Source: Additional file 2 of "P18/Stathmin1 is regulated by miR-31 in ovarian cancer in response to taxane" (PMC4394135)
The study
The authors work with KF-TX, a taxane-resistant subline of the human serous ovarian cancer line KF. They examine the microRNA miR-31, the microtubule-regulating protein stathmin 1 (STMN1) and the response of the cells to taxane.

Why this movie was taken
It is one of two long-term live-cell movies used to follow individual cells through the cell cycle. The clones compared are KF-TX stably overexpressing the miR-31 precursor and a GFP control; which clone this file shows is not stated and is unsure. No taxane is mentioned for this imaging. Single panel, phase contrast, 20x objective, no fluorescent marker shown. The methods give one image every 2 min for 36 h; the file has 721 frames. No clock or scale bar is known. The authors scored mitotic entry by loss of the nuclear envelope or extensive rounding, and mitotic exit by first indentation of the plasma membrane.

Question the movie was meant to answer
How do individual cells of this clone behave over time, and how long do they spend in interphase and in mitosis?

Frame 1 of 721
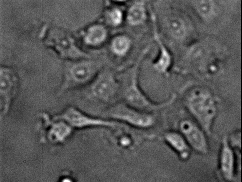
These are human serous ovarian cancer cells of a taxane-resistant line, growing as a sparse, loosely connected population. In interphase, each cell's microtubules support its shape, transport and migration; at mitosis they are rebuilt into a spindle while the cell rounds up, and chromosome attachment must satisfy the spindle checkpoint before anaphase. Stathmin bears on that switch: in other work it sequesters tubulin dimers and promotes microtubule catastrophe, and its phosphorylation at mitotic entry relieves this activity so the spindle can form. miR-31 might therefore alter the timing of division if it changes stathmin levels, but this clone may be either the miR-31 overexpresser or the GFP control. With no taxane mentioned, the movie probes its baseline cycle.

Most cells are now in interphase, spread thinly enough that phase contrast resolves nuclei and nucleoli. Others are spindle-shaped with long processes, suggesting migration or stretched adhesions, and a few hold dark, vacuole-like inclusions. Two neighbouring cells in the upper cluster are rounded and phase-bright. They could be entering mitosis, respreading after division or only weakly attached; the round central structure in one looks like a nucleus, and no metaphase plate is clear, so one frame cannot decide. The small, very bright bodies are probably dead cells or fragments.

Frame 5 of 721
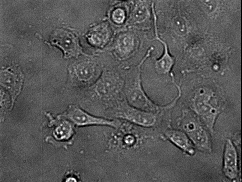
The population is still in interphase, and no cell meets either mitotic criterion over this short interval. Much of the apparent flattening since the opening comes from sharper focus, so it cannot be counted as spreading. I would now revise the earlier reading of the two rounded cells in the upper cluster: both have granular interiors and spread margins, and the lower one appears to retain a nucleus with nucleoli, so neither looks mitotic. Whether they recently divided remains unknown.

The clearest activity is at cell edges. The vacuole-bearing rounded cell holds an irregular, changing skirt of membrane, probably actin-driven ruffling and adhesion remodelling. The teardrop-shaped cell broadens slightly while keeping its long process, and its lower process seems to meet its neighbour's curved extension. The neighbour's opposite extension ends in a bulb and becomes beaded, perhaps as it loses tension or begins retracting, although its tip has barely moved. Microtubules probably support these long processes, but they are not visible here.

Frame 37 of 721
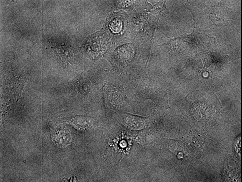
The cells are remodelling their long interphase processes, and none clearly divides. Early in the interval, while the cells are still sharp, the curved cell beside the teardrop-shaped one withdraws its bulb-ended extension and becomes compact, supporting the earlier guess that it was retracting. The teardrop-shaped cell broadens and its body loses its clear link with the long upper process; its lower process straightens and keeps a bulb. Adhesion release with actomyosin contraction probably drives these changes, with microtubules dismantled in the shrinking processes. Meanwhile, the spindle-shaped cell below extends its process to the granular bright body, and its vacuole-bearing neighbour loses much of its ruffling skirt.

Focus then drifts away, so later fading of processes, nuclei and vacuoles cannot be read as retraction or nuclear envelope loss. The small, round cell at the top of the cluster stays round, with clumped contents but no plate or indentation. Prolonged mitosis, poor attachment or dying all remain possible, so it should not yet be scored.

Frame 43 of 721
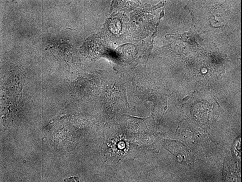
The cells stay in interphase over this short interval, and none shows nuclear envelope loss, new extensive rounding or a cleavage indentation. Thin margins and processes return to view, especially in the upper cluster, where a broad, flat cell keeps a long edge and tapering extensions. Several lower cell bodies fade at the same time, so a focus change toward the thin, attached parts explains this better than rapid spreading.

The small round cell at the top of the cluster looks narrower and its clumped contents change pattern, but it forms no clear plate or furrow, and refocusing could contribute. A curved outline around it suggests that it lies on or beside a flatter cell, or is a rounded compartment inside one, so even its identity as a separate cell is uncertain. The neighbour below keeps a round, granular interior, again arguing against mitosis. The dark body beside it appears abruptly and is probably floating material rather than a newly rounded cell.

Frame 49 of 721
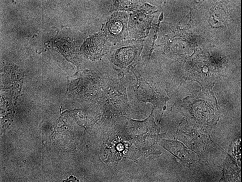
The cells are remodelling their edges in interphase, and none shows a clear furrow or chromosome plate. The broad, flat cell in the upper cluster draws back the corner that reached the bulb-tipped process, which remains as a separate strand. Late in the interval, the lower-left cell loses much of the process on its outer side and gains an angular margin with a short spike. These abrupt changes suggest local adhesion release with actomyosin pulling, although focus toward the thin edges adds contrast. The cell left of the cluster shows a longer process reaching toward its neighbour, possibly true extension.

The dark body has gone, supporting floating material. The cell it partly hid now shows a granular oval, probably its nucleus, inside a tapering margin, again arguing against mitosis. Above it, the small round body becomes more circular within a flatter outline. The simplest reading is one poorly attached cell starting to spread, with its thick nuclear region standing out inside a thin new margin; nucleolus-like spots inside the body earlier in the movie fit that. An overlying rounded cell or an engulfed cell would also fit, so it still cannot be scored as mitotic entry.

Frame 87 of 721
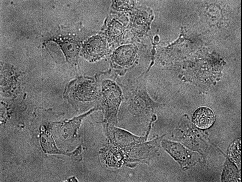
A cell on the side of the field opposite the lower-left cell rounds up, the first convincing mitotic entry here. It stays spread, with a large nucleus, for most of the interval, then abruptly pulls in its margins, leaving thin tethers to the substrate and a neighbour before becoming a smooth sphere. Its flat neighbours share the same improving focus, so this is real. In other cells, Cdk1 drives adhesion loss and cortical actomyosin tension while microtubules rebuild into a spindle; phosphorylated stathmin would permit that here. Its nuclear outline is no longer clear and its contents look coarsely clumped, but no plate is resolved. Without blebbing, death is less likely.

The lower-left cells gain concave, taut-looking edges and a long arm toward the central elongated cell, suggesting contraction between persistent adhesions, though focus sharpens them.

In the upper cluster, the small round body gives way to a nucleus-like oval in a flatter cell, without a visible furrow, weakening the idea of prolonged mitosis.

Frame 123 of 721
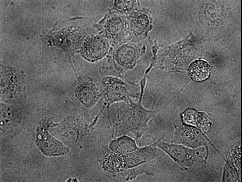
The first rounded cell completes the step the checkpoint guards: it begins to cleave, confirming that its rounding was mitotic. It stays a smooth sphere until it elongates in the image just before this frame, then becomes two touching lobes. The first membrane indentation, the authors' exit criterion, therefore comes about 21 distinct images after it rounded. In other cells, checkpoint release activates APC/C, which triggers chromosome separation and cyclin B loss; RhoA then drives an actomyosin ring between the separated chromosomes. No plate or segregation is resolved here, so accurate chromosome sharing cannot be judged.

The large granular cell above it probably enters mitosis. Its margins draw in gradually, then it quickly becomes a sphere, leaving straight retraction fibres that, in other cells, hold the mitotic cell in place and guide respreading.

Among interphase cells, the bulb-tipped process of the lower central cell shortens and disappears, while the upper strand now links to the flat central cell. The lower-left arm detaches from its neighbour, probably ending the tension suggested earlier.

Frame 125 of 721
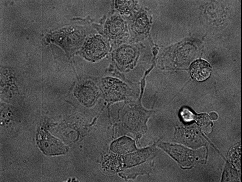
The dividing cell's cortex becomes strongly unequal just after furrowing. Over about one distinct image, its two touching lobes become a compact, highly refractile lobe joined by a narrow neck to a paler one bearing clear, rounded blebs. Actomyosin contraction is probably constricting the neck and raising pressure, with membrane bulging where the cortex detaches or is weak. In other cells, polar blebs release this pressure during cytokinesis, and unequal cortical tension can push cytoplasm between daughters. The bright lobe could also be lifting off or shrinking, and early death or failed cytokinesis remains possible. The mitotic exit score stands, but separation is not yet shown.

The upper rounded cell stays spherical and tethered. Its contents rearrange without a clear plate or furrow, fitting continuing mitosis. A nucleus in its flat neighbour comes into view, as does one near the lower-left cell, probably through refocusing, so those cells are still in interphase.

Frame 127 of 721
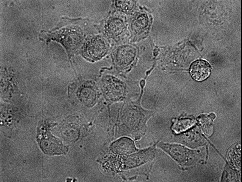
The dividing cell's two halves keep changing shape, making lift-off or collapse of the bright lobe less likely than it seemed one distinct image ago. The compact lobe lengthens, loses most of its refractility and gains an angular edge with small blebs. Its partner broadens, and its large blebs shrink or merge into its margin. Cortical tension in the bright lobe has probably fallen while actin rebuilds beneath its partner's blebs. The angular edge could mean early re-attachment, but one image cannot separate that from further contractile shape change during cytokinesis. The earlier asymmetry now looks like a passing pressure imbalance. The halves still meet at a narrow, dark junction, perhaps an intercellular bridge, so final separation and equal chromosome sharing remain unshown.

The upper rounded cell stays spherical and tethered, with clumped contents but no clear plate or furrow, consistent with continuing mitosis. Its neighbour's nuclear outline fades, but that cell remains flat, so mitotic entry cannot be scored. The long upper strand becomes more beaded, possibly as it loses tension.

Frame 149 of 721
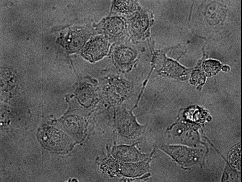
The upper rounded cell now passes from mitosis into cytokinesis, making its rounding a confirmed mitotic entry. It stays spherical for the first half of the interval, then within about two distinct images becomes an elongated, blebbing pair of lobes. Its exit score falls there, only about 12 distinct images after it rounded against about 21 for the first cell, so neighbouring cells already differ in mitotic duration. A large bleb on the outer lobe's far pole probably vents cortical pressure, as in the first division. Chromosome sharing remains unseen.

The first pair does not respread yet: its halves round up within two distinct images, stay pressed together while blebbing, and end as a crumpled, highly refractile mass. Delayed adhesion on top of a neighbour, failed cytokinesis or early death could explain this; later spreading will decide.

The flat cell beside the new daughters narrows and gains a taut, concave edge. The beaded strand straightens and pulls on the central cell's margin, suggesting renewed tension. At lower left, two cells broaden into contact along a shared border.

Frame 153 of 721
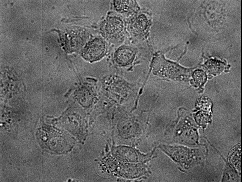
The newest daughters are moving from furrowing into early re-attachment. The large polar bleb on the outer lobe shrinks and is replaced by a rough, spiky margin as that lobe broadens, fitting recovery of the actin cortex and new adhesions. The inner lobe stays compact with an oval, sharply outlined interior. This could be a re-forming nucleus or simply the rounded cell edge, so nuclear reassembly cannot be scored, and the pair still touch.

The first pair's crumpled mass turns and resolves into two granular lobes with a clear groove, becoming less refractile. This weakens collapse into one cell or a failed furrow, and better fits two poorly attached daughters riding on a neighbour. Neither spreads yet, so early death remains possible.

The central flat cell loses its taut, concave margin while the beaded strand stays straight, suggesting that the strand's pull on it has released, though defocus of this cell contributes. In the upper cluster, a broad ruffled edge appears and then breaks into thin streaks, probably transient lamellipodial activity.

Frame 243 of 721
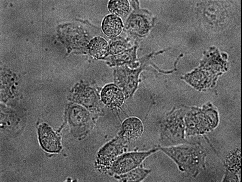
More cells now enter mitosis, and two complete it. Below the upper cluster, a flat cell rounds, then forms a dumbbell about 10 distinct images later and becomes two lobes that start to flatten. At the bottom, the lower of two spread cells rounds at the field edge and, about eight distinct images later, is replaced by two bodies: one beside the granular clump and one at the edge. Its spindle-shaped neighbour stays spread throughout. These are short mitoses, fitting prompt checkpoint satisfaction, though chromosomes are unresolved.

The small round cell in the upper cluster stays compact without a furrow, either still mitotic or poorly attached. By the end, the cluster cell above it, another at the top field edge and two central cells have also become spheres, the central ones trailing straight retraction fibres: probable mitotic entries, as adhesions release and cortical tension rises.

The earlier daughters recover. The second pair spreads quickly; the first loses its refractile lobe more slowly, making early death unlikely, though its two oval outlines could be overlapping daughters or one binucleate cell. The strand-bearing flat cell detaches from the second pair and moves toward the centre, absorbing the beaded strand and leaving branched tail processes, fitting migration with rear retraction.

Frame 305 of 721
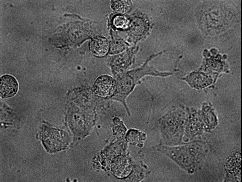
Entry and exit now roughly balance, and cell-to-cell differences in mitotic duration become visible. The lower central sphere keeps its retraction fibres for most of the interval, then late on becomes two blebbing lobes, confirming mitosis about 30 distinct images after it rounded; anaphase and contractile-ring furrowing probably occurred just before. Its upper neighbour is still round after just over 30, about one and a half times the first cell's mitosis, fitting a checkpoint still unsatisfied, though its chromosomes are unresolved. The spheres at the top edge and beside the upper cluster also stay round.

The bottom spindle-shaped cell rounds early. It lay beside the earlier bottom division and was not one of its daughters, so this is no rapid second mitosis. A granular cell at the left field edge draws in and becomes a sphere late, within about two distinct images.

The upper cluster's sphere, about 40 distinct images round, abruptly gives way at the end to a small, highly refractile body beside thin membrane. Death is possible, but the first pair also passed through a refractile phase and recovered. Daughters below flatten, one showing a nucleus-like oval. The first pair's halves separate further, weakening the binucleate reading, while the second pair's outer daughter blebs again, perhaps from cortical stress.

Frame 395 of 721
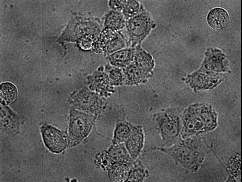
Mitotic duration now varies clearly between neighbours. The long-held central sphere finally becomes two blebbing lobes about 42 distinct images after rounding. The branched migrating cell beside it withdraws its processes within about two, becomes a sphere and splits about 11 later. The top-edge sphere also elongates and furrows early, after roughly 55, and one blebbing half turns briefly refractile before both become compact bodies. Late-satisfied spindle checkpoints could explain the slow exits, but chromosomes are unresolved.

The fast cell's daughters soon flatten and regain nucleus-like ovals. The slow central cell's daughters differ: one stays compact, while the other keeps blebbing, suggesting delayed cortical recovery or early death. The flat cell at upper right draws in and rounds, a probable new mitotic entry, while the left-edge and bottom spheres persist.

In the upper cluster, the refractile body gives way to two less refractile, granular bodies, weakening death and favouring division. Beside it, the small sphere elongates and splits into a body that becomes refractile and a granular partner; it had been clearly spherical for about 65 distinct images and compact for longer, so this is the slowest probable mitosis so far. The lower central daughters spread along a shared border. The first pair's two ovals share one outline here, but overlap could hide a border.

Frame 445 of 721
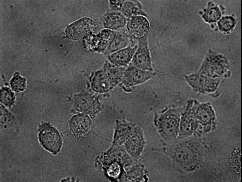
The population keeps cycling, and the spread in mitotic duration widens. The upper-right sphere elongates, furrows through a dumbbell stage and becomes two blebbing daughters about 21 distinct images after rounding. The left-edge sphere splits after about 66, among the longest mitoses here; the small upper-cluster cell may have taken as long or longer. A persistently active spindle checkpoint could explain this, but chromosomes are unresolved.

The bottom spindle-shaped cell, round for about 90 distinct images, abruptly leaves that state: it becomes refractile, stretches into a two-lobed shape, then contracts to a compact bright body. Delayed division with one half lifted off, or death after a long arrest, would both fit.

Three flat cells round up in turn: the outer upper-cluster cell, its counterpart on the opposite side, and the cell beside the lower-left oval one. The first then elongates after roughly 15 distinct images, perhaps in anaphase, but without a clear indentation it cannot yet be scored as exiting. A wedge-shaped neighbour extends beneath the second, probably occupying vacated substrate.

The slow central cell's blebbing daughter smooths and regains a nucleus-like oval, making early death unlikely. A border now separates the first pair, weakening the binucleate reading. The cluster's refractile bodies fail to spread, reviving death as a possibility.

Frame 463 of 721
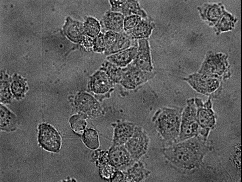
The three recently rounded cells now leave mitosis within about nine distinct images. The outer upper-cluster cell furrows first, confirming that its elongation was probably anaphase; a large polar bleb vents pressure, then its outer daughter respreads while the inner stays round. In other cells, cortical actomyosin is lost from the poles as the anaphase spindle elongates [PMC8490981], which would favour such a bleb. Its counterpart gives way to two adjoining bodies, probably daughters, but neighbours hide the furrow. The cell beside the lower-left oval one stays spherical and tethered until late, then splits within one or two distinct images. Its outer lobe is briefly very refractile, probably bulging under cortical tension, then dims. These three spent only about 13 to 16 distinct images in mitosis, well below the left-edge cell's 66.

That slow cell's daughters still broaden with spiky margins, as do the upper-right pair as their blebs subside, so prolonged mitosis did not prevent re-attachment. The bottom bright body loses refractility, and a second round body comes into view against it, favouring a late division over death without settling it; one cluster body remains compact and granular.

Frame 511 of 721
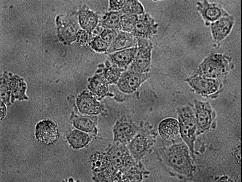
The population keeps cycling: new cells round while recent daughters re-enter interphase. The outermost flat cell of the right-hand trio draws in its margins, then becomes a sphere within about four distinct images. It stays furrowless for at least 11 more, a probable mitosis whose exit cannot yet be scored. Its neighbour sends a tapering process past it, perhaps exploring freed substrate. The lower-left oval cell rounds only at the end, becoming a coarsely granular sphere; Cdk1-driven cortical tension is likely, but without later images detachment or stress remains possible.

The pair beside it recovers unequally. The upper daughter puts out thin margins first, while the lower stays round and briefly blebs before flattening; both regain nucleus-like ovals along a shared border, fitting falling mitotic tension and adhesion re-formation. The inner upper-cluster daughter respreads too, and the upper-right pair flattens, one daughter becoming tapered. The bottom bright body dims and spreads next to the granular clump, while its round companion flattens beside it, so two daughters of the long-rounded bottom cell are likelier than death. The dark inclusions there belong to the clump, which held a similar dark spot before.

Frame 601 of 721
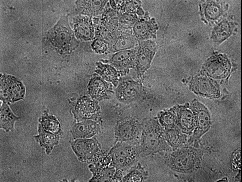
Two more mitoses finish, again with different durations. The lower-left sphere elongates, then splits about 18 distinct images after rounding, ruling out detachment or stress as the main reason it rounded. The sphere beside the right-hand trio rounded earlier yet divides later, after roughly 37, fitting slower checkpoint satisfaction, although its chromosomes are unresolved. Its daughters flatten within about 15 distinct images, and one regains a nucleus-like oval. The lower-left pair recovers unevenly, the lower daughter spreading spiky margins first. Falling mitotic kinase activity probably allows adhesions to re-form in both pairs.

In the upper cluster, the outer cell fans out a thin margin and becomes broad and flat, while its small granular neighbour apparently spreads too, weakening death for that body; another stays compact. The central flat cell extends a crescent-shaped lamella, then withdraws it, perhaps through transient Rac-driven protrusion. The upper-right pair separates, probably by migration. A left-edge sphere becomes angular and attached, but the field boundary could hide a division.

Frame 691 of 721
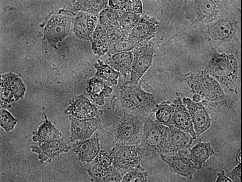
Another interphase cell completes mitosis. The flat cell below the right-hand trio pulls in its margins and becomes a coarsely granular sphere within about two distinct images. It stays round, then narrows and turns irregular, in late anaphase or early furrowing, and two separate daughters follow within one or two images. Its mitosis lasted about 16 distinct images, well below the slow left-edge cell's 66. The spindle checkpoint was probably satisfied without long delay, though no plate is resolved. One half is briefly more refractile and both bleb; they spread within about 15 more distinct images, one lengthening along the substrate, as adhesions re-form.

Elsewhere, the central flat cell gains a smooth concave edge toward the tapering cell above it, probably a contractile margin held between adhesions. The lower-left daughters spread further. The upper cluster's remaining compact body lengthens into a granular cell, weakening death, although overlap could mislead. The central-left cell contracts and becomes more refractile without forming a sphere, so mitotic entry cannot be scored. The outer upper-cluster cell draws in briefly but then shows a clear nucleus, arguing against mitosis.

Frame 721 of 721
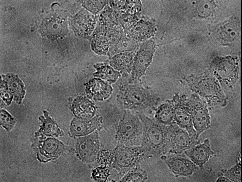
The population ends the movie mostly in interphase, with no new furrow. The lower-left daughters keep recovering unequally: the lower one smooths its spiky outline, shows a clear nucleus with nucleoli and stretches a process toward its neighbour. Late on it pushes out a curved, thin margin that folds back, probably an actin-driven ruffle. The upper daughter stays angular. A left-edge cell also shows a nucleolus-bearing nucleus.

The tapering cell retracts its tail late, as the central flat cell loses its concave edge. Their near-simultaneous release supports a margin held under tension between adhesions.

A bottom cell shrinks within about five distinct images into a small, dark, irregular body; death or detachment seems likelier than mitosis, but the movie ends too soon. Two central-left cells become rounder yet stay granular and rough-edged, so mitotic entry remains unscored.

Across the movie, mitosis ranged from about 10 distinct images, perhaps fewer at the field edge, to about 66, and two cells may have stayed round longer. Without the other clone this spread cannot be attributed to miR-31 or stathmin.

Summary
These ovarian cancer cells alternate between spread interphase, when microtubules and actin support shape and movement, and rounded mitosis, when adhesions loosen and a spindle forms. In other cells, the checkpoint delays anaphase until chromosomes attach, and stathmin phosphorylation weakens its hold on tubulin [PMC4605623], which permits spindle assembly.

Early on (frames 1 to 49), the cells only remodelled edges and processes. The first rounded at about frame 81 and furrowed at 123; a second furrowed at 139. Between 153 and 463 many cells rounded, furrowed and blebbed, with neighbours differing widely in mitotic duration. Three more furrowed after that, at about 545, 563 and 645. Most daughters respread and regained nucleus-like ovals, so by frame 721 the field was more crowded and mostly in interphase. One bottom cell then shrank, perhaps dying.

Two frames make about one distinct image. At the stated 2 min per image the movie would last about 12 h; if it covers 36 h, each distinct image represents about 6 min. Spindles and chromosomes were never resolved.

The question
The movie answers this partly. Cells of this clone enter mitosis, divide and mostly recover. From full rounding to first indentation, mitosis took about 10 to 20 distinct images in most cells: 21 in the first (81 to 123), 12 in the second (115 to 139), 10 in a flat cell below the upper cluster (199 to 219). A slower group took about 29 to 55, including a central cell at 42 (243 to 327), and the left-edge cell took about 66 (299 to 431). That range, 10 to 66, is about 20 min to 2.2 h at 2 min per image, or 1 to 6.6 h at 6 min; one bottom cell at the field edge may have been faster still. Two more cells stayed round longer but are less certain: a small upper-cluster cell, clearly spherical for at least 65 images, and a bottom cell, about 90. I followed no cell from its birth to its own next mitosis, so interphase has no measured length.

In the study's companion movie many cells end rounded, and one was a sphere for about 185 distinct images before splitting. Neither file is labelled by clone, so this difference cannot be assigned to miR-31 or stathmin.

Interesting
First, daughters often bleb and recover unequally. One half commonly turns refractile for a few images, as in the first pair (125) and the pair beside the lower-left cell (461). Cortical tension may be unbalanced at mitotic exit. The asymmetry is clear, the cause a guess. Imaging myosin II and membrane while mildly inhibiting ROCK would test it.

Second, prolonged mitosis did not prevent division or respreading: the left-edge cell's daughters re-attached after about 66 images, and the bottom cell probably divided after about 90. These cells may tolerate mitotic delay, which might be relevant to taxane resistance. I am fairly sure of the delay, not of that link. H2B and tubulin markers, brief checkpoint (Mps1) inhibition, and daughter tracking for p53–p21 arrest would show its cause and cost.

Third, a small round body in the upper cluster (frames 37 to 49) lay within a flatter outline and became a nucleus-like oval by 87. It is most simply one poorly attached cell spreading around its own nucleus; a cell-in-cell structure is possible but less likely. Confidence is low, because focus drifted. Two-colour mixed cultures with confocal stacks would separate these.

